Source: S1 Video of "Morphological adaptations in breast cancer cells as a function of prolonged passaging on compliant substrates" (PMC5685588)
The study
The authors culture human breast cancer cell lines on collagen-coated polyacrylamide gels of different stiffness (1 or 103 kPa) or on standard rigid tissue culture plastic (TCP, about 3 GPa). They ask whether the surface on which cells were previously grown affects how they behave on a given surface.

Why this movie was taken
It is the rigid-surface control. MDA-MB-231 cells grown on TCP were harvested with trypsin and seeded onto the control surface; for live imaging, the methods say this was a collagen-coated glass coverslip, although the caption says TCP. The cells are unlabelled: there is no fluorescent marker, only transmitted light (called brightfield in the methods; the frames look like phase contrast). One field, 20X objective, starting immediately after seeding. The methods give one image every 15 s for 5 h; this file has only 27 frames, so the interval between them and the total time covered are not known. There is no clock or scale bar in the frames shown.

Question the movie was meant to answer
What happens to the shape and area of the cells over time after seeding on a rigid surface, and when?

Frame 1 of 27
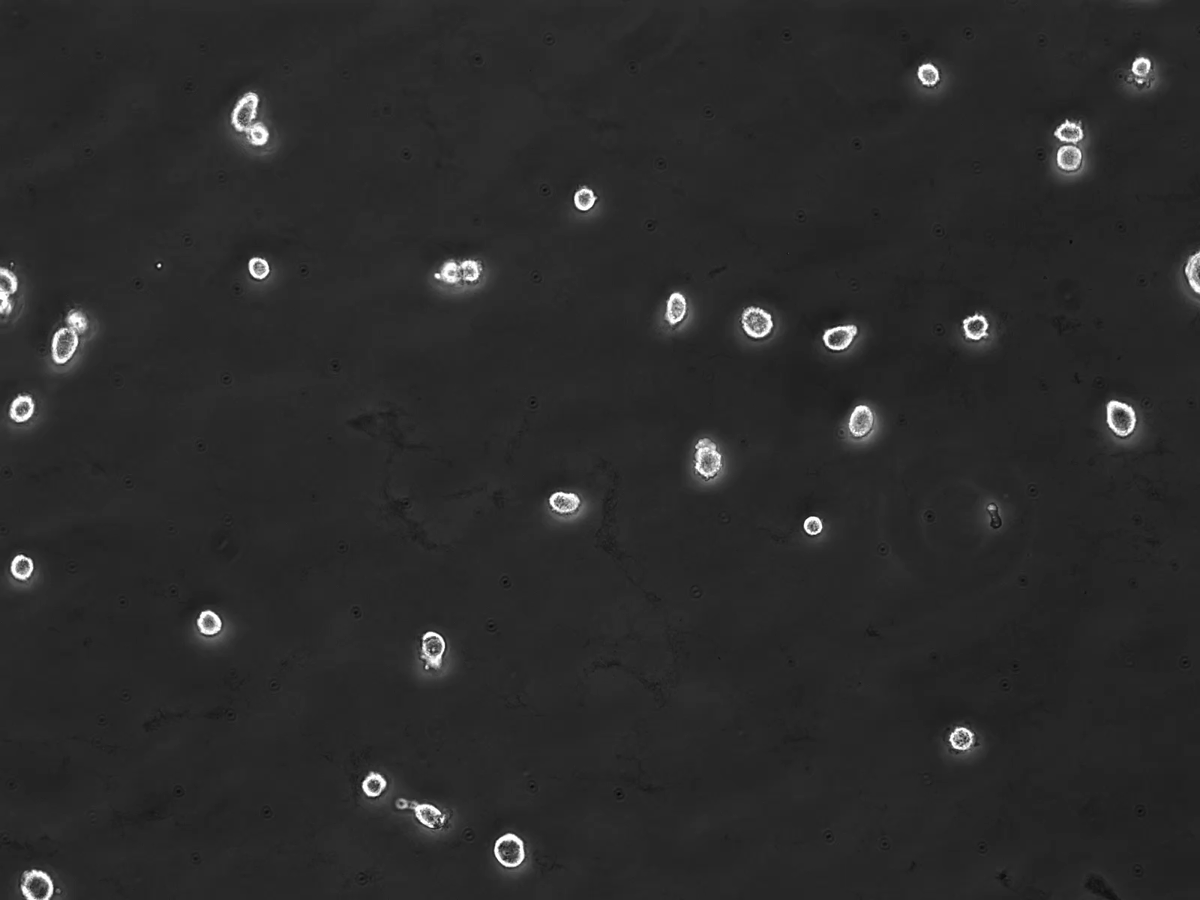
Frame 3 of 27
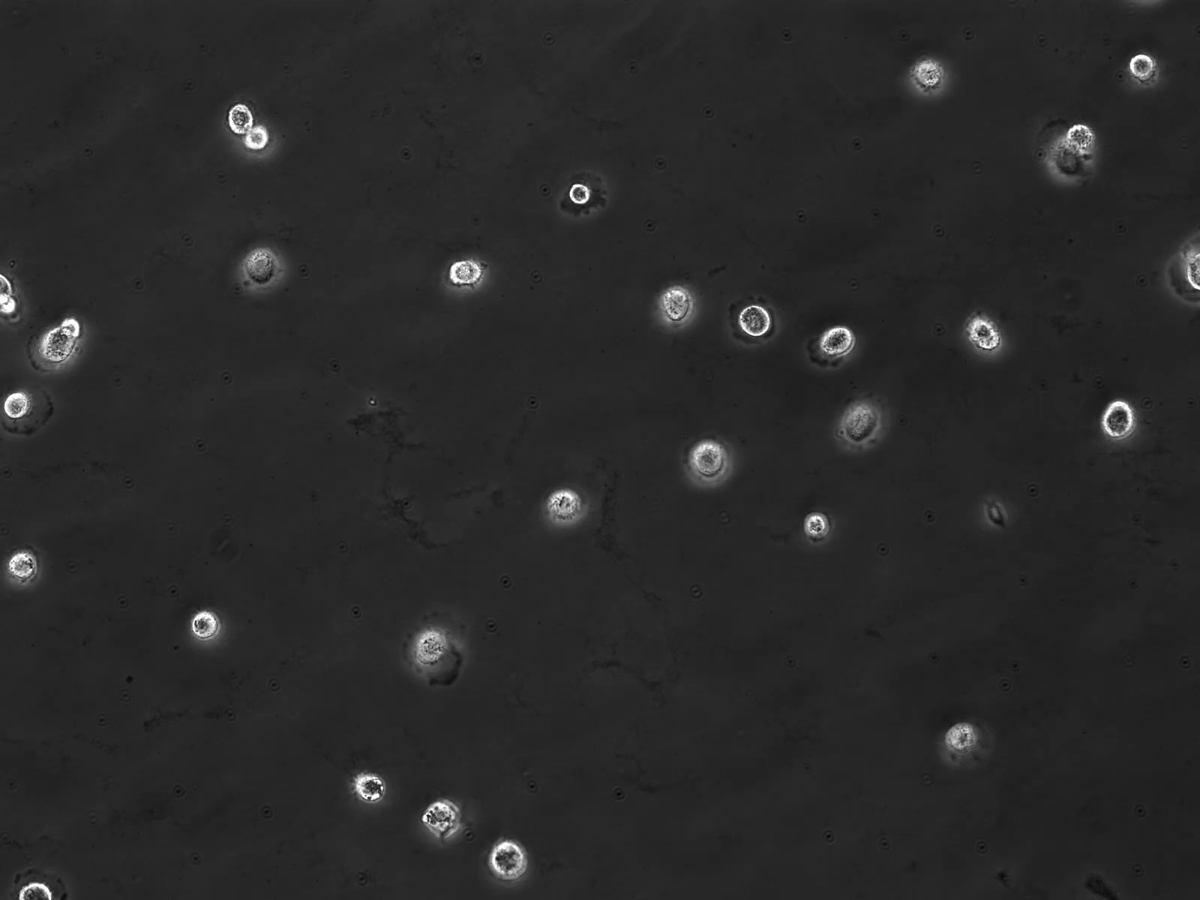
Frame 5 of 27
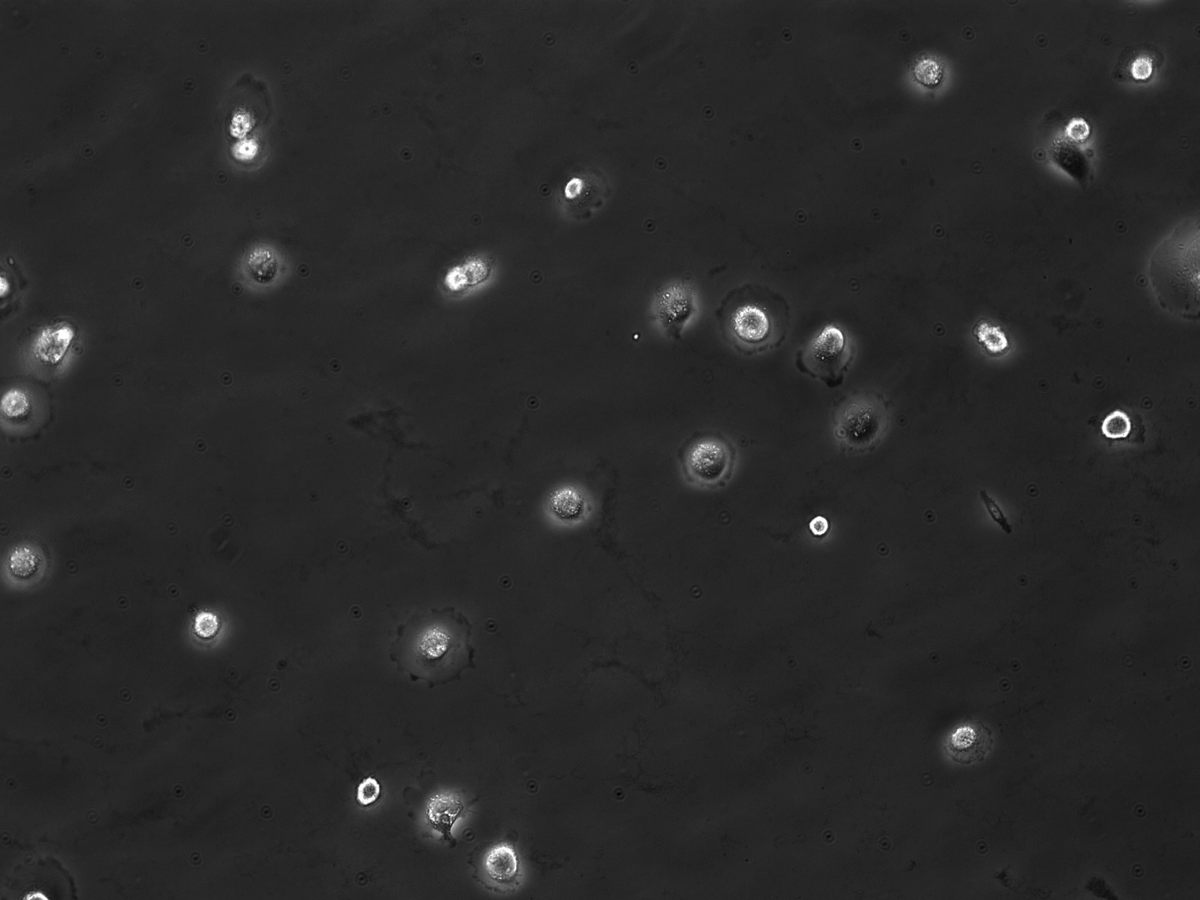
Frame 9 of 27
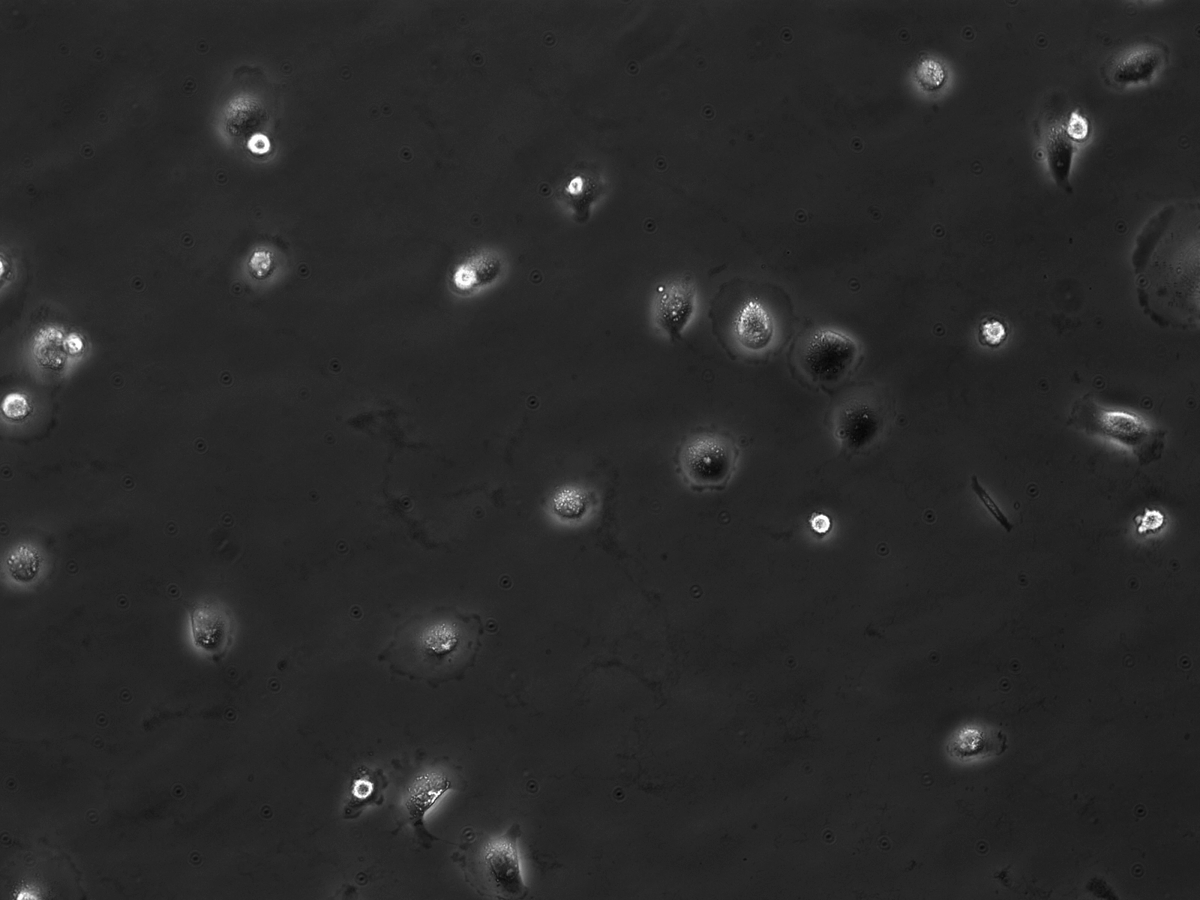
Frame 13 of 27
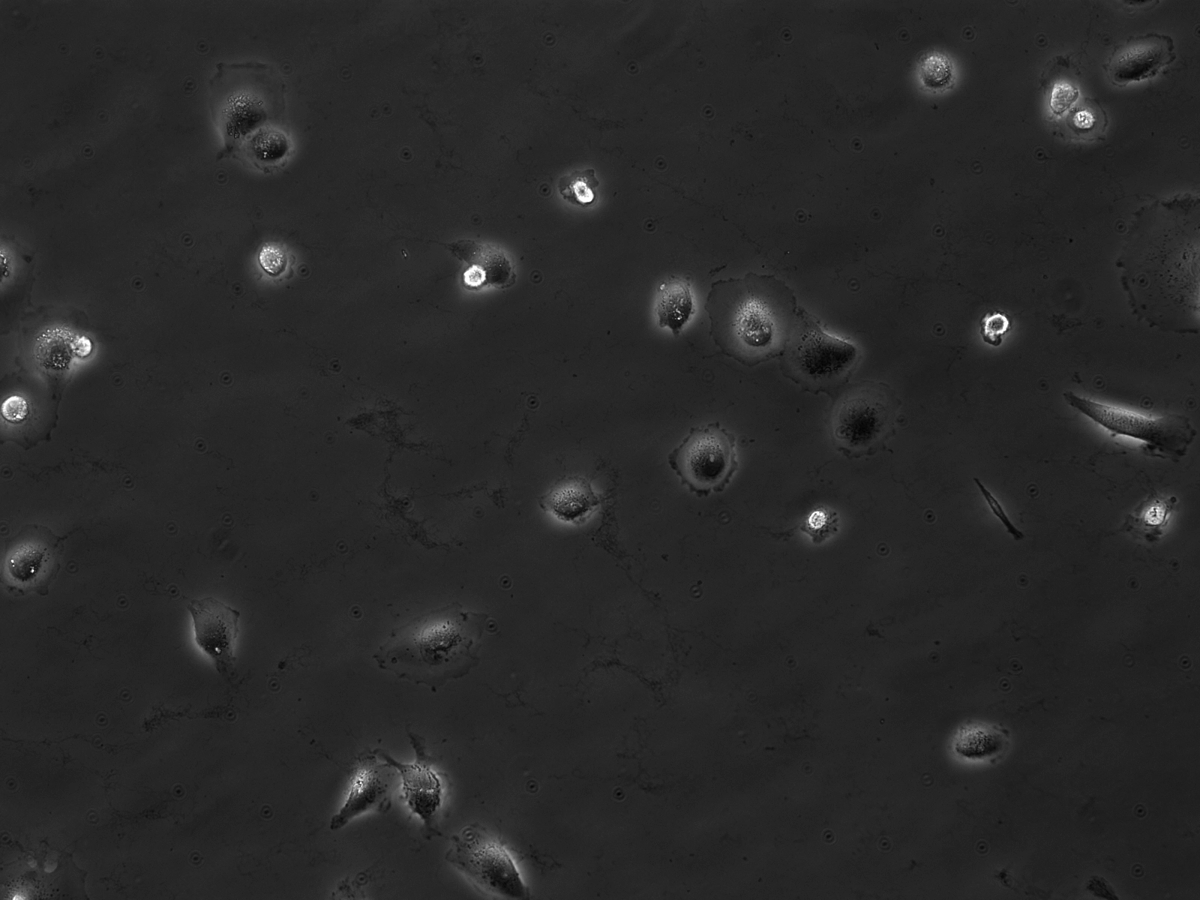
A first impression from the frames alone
In every clear touching pair, one cell flattens first while its partner stays round, then the partner converts abruptly or never. Seen: in the upper-right pair one cell is flat by frames 2-4 and the other is round until about frame 12. In the upper-left pair the partner stays bright to frame 10 and is flat at frame 11. In the upper-centre pair the second cell stays round to about frame 18, shows a ring of lamella at 19 and is flat at 21. The left-edge bright body never flattens. Inference: a partner may block spreading by sitting underneath, by contact signalling or by competing for collagen, with the delay ending as a switch. Four pairs are too few to exclude chance, and some single cells also stay round.

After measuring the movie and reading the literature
Touching cells flatten at times chance could give
In four of four scored touching pairs of freshly seeded breast cancer cells one cell flattened at least 3 frames before its partner, but gaps this large are not clearly beyond those between unrelated cells, and five pairs in a second movie had smaller gaps than random pairing gives on average.

Tests that count against, or are missing, come first. A contact delay needs within-pair gaps larger than those between unrelated cells. In this movie they are not clearly larger (P=0.13; 0.40 without a doubtful body), and in the one other movie scored they are smaller on average. Height, cause and a never-touched control cannot be tested here. Other thresholds, blinded scoring and S2, S4 and S5 pair counts were not run.

Trypsinised cells landing on a rigid collagen surface stay round and bright, then extend a thin lamella, and the body collapses to a flat dark shape. In 4 of 4 scored touching pairs one cell does this first. The other follows 3 frames later (upper left), about 13 (upper centre), about 12 (upper right), or not by frame 27 (left edge). Matching Fig 8A by eye suggests about 5 minutes per frame. 'Abruptly' fits two of these pairs; upper right is more gradual.

One member of any pair must be first. Twenty-one cells apart at frame 1 flatten between frame 2 and beyond 27, median 7, though some touch neighbours later. Pairing them at random gives a mean gap of 8.1 frames, against 12.5 observed, or 9.3 without the left-edge body. Six lone cells convert in two or three frames, as fast as the upper-left partner. Other results lean towards a delay: all 4 later partners flatten at or after frame 11 (P=0.012, or 0.050 without the left edge, a cut chosen afterwards), and later partners exceed singles (P=0.017, or 0.048), a comparison biased by picking the later of two. With four pairs, chance is neither excluded nor proved.

In S3, on a stiff gel with pre-adapted cells, five pairs have gaps of 3, 5, 1, 11 and 1 frames, mean 4.2 against 7.8 at random. Two abutting pairs flatten within a frame of each other. Those times were corrected by eye.

Shielding by perching remains possible in some pairs: bodies overlap in projection in 3 of 4 pairs, and one late cell spreads first on its free side. That is seen; that the partner caused the wait is inference.

Figs 8 and 9 show this experiment; neither analyses pairs. The paper mentions clusters delaying on soft gels. Asynchronous spreading with fast individual conversion is described in PMC6310885. I score this as ordinary variation in these pairs, with shielding an untested minor possibility.

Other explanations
1. Perching or steric shielding, about 20% as a real contributor in some pairs. For: bodies overlap in projection in 3 of 4 pairs early (upper left frame 4, upper centre 3, left edge 2-3 and 10); upper-centre cell first sends a crescent on its free side (1 of 4); upper-right cell separates from its neighbour at 12 and has a lamella at 13 (1 of 4). Against: no height information; separations read by eye change little; S3 pairs 3 and 5 abut yet flatten within 1 frame. 2. Contact signalling or collagen competition, under 5%: untested here; S3 speaks against a general rule. 3. Size or viability: later body is smaller in 2 of 4 pairs, but size and lag do not correlate in 21 singles (rho -0.17, P=0.45). The left-edge body may be a dying cell or debris; untested. 4. Imaging artefact: unlikely.

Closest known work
Nearest opened: PMC6310885 (passages). Same: spreading is asynchronous across the population and non-linear in each cell, fast (5-20 min) then slow, with large heterogeneity cited from earlier work. Differs: cells were seeded so that they did not touch; no pairs. PMC5685588 (source, passages opened): clusters delayed on 1 kPa gels. Only abstract openings seen: PMC2581916 (phases of fibroblast spreading) and PMC8491951 (MDA-MB-231 doublets, migration not spreading onset). Searches in checks showed no pair-timing paper among their results; they cannot show that none exists. Left as new: only the four descriptive pair timings.

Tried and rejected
Size as cause (no correlation). A pair-specific switch (6 singles convert in 2-3 frames). Separation before conversion: by-eye distances small and inconsistent, so not used. Whole-frame registration as drift measure: disagrees with the stationary dust rings, so not used. S3 tracking merged touching cells and jumped to newcomers; times were corrected by eye, 24 of 28 tracked lone cells used, 4 omitted (h, l, q, C), so that test is approximate. Not run, no calls left: other brightness thresholds, blinded scoring, pair counts in S2, S4 and S5.

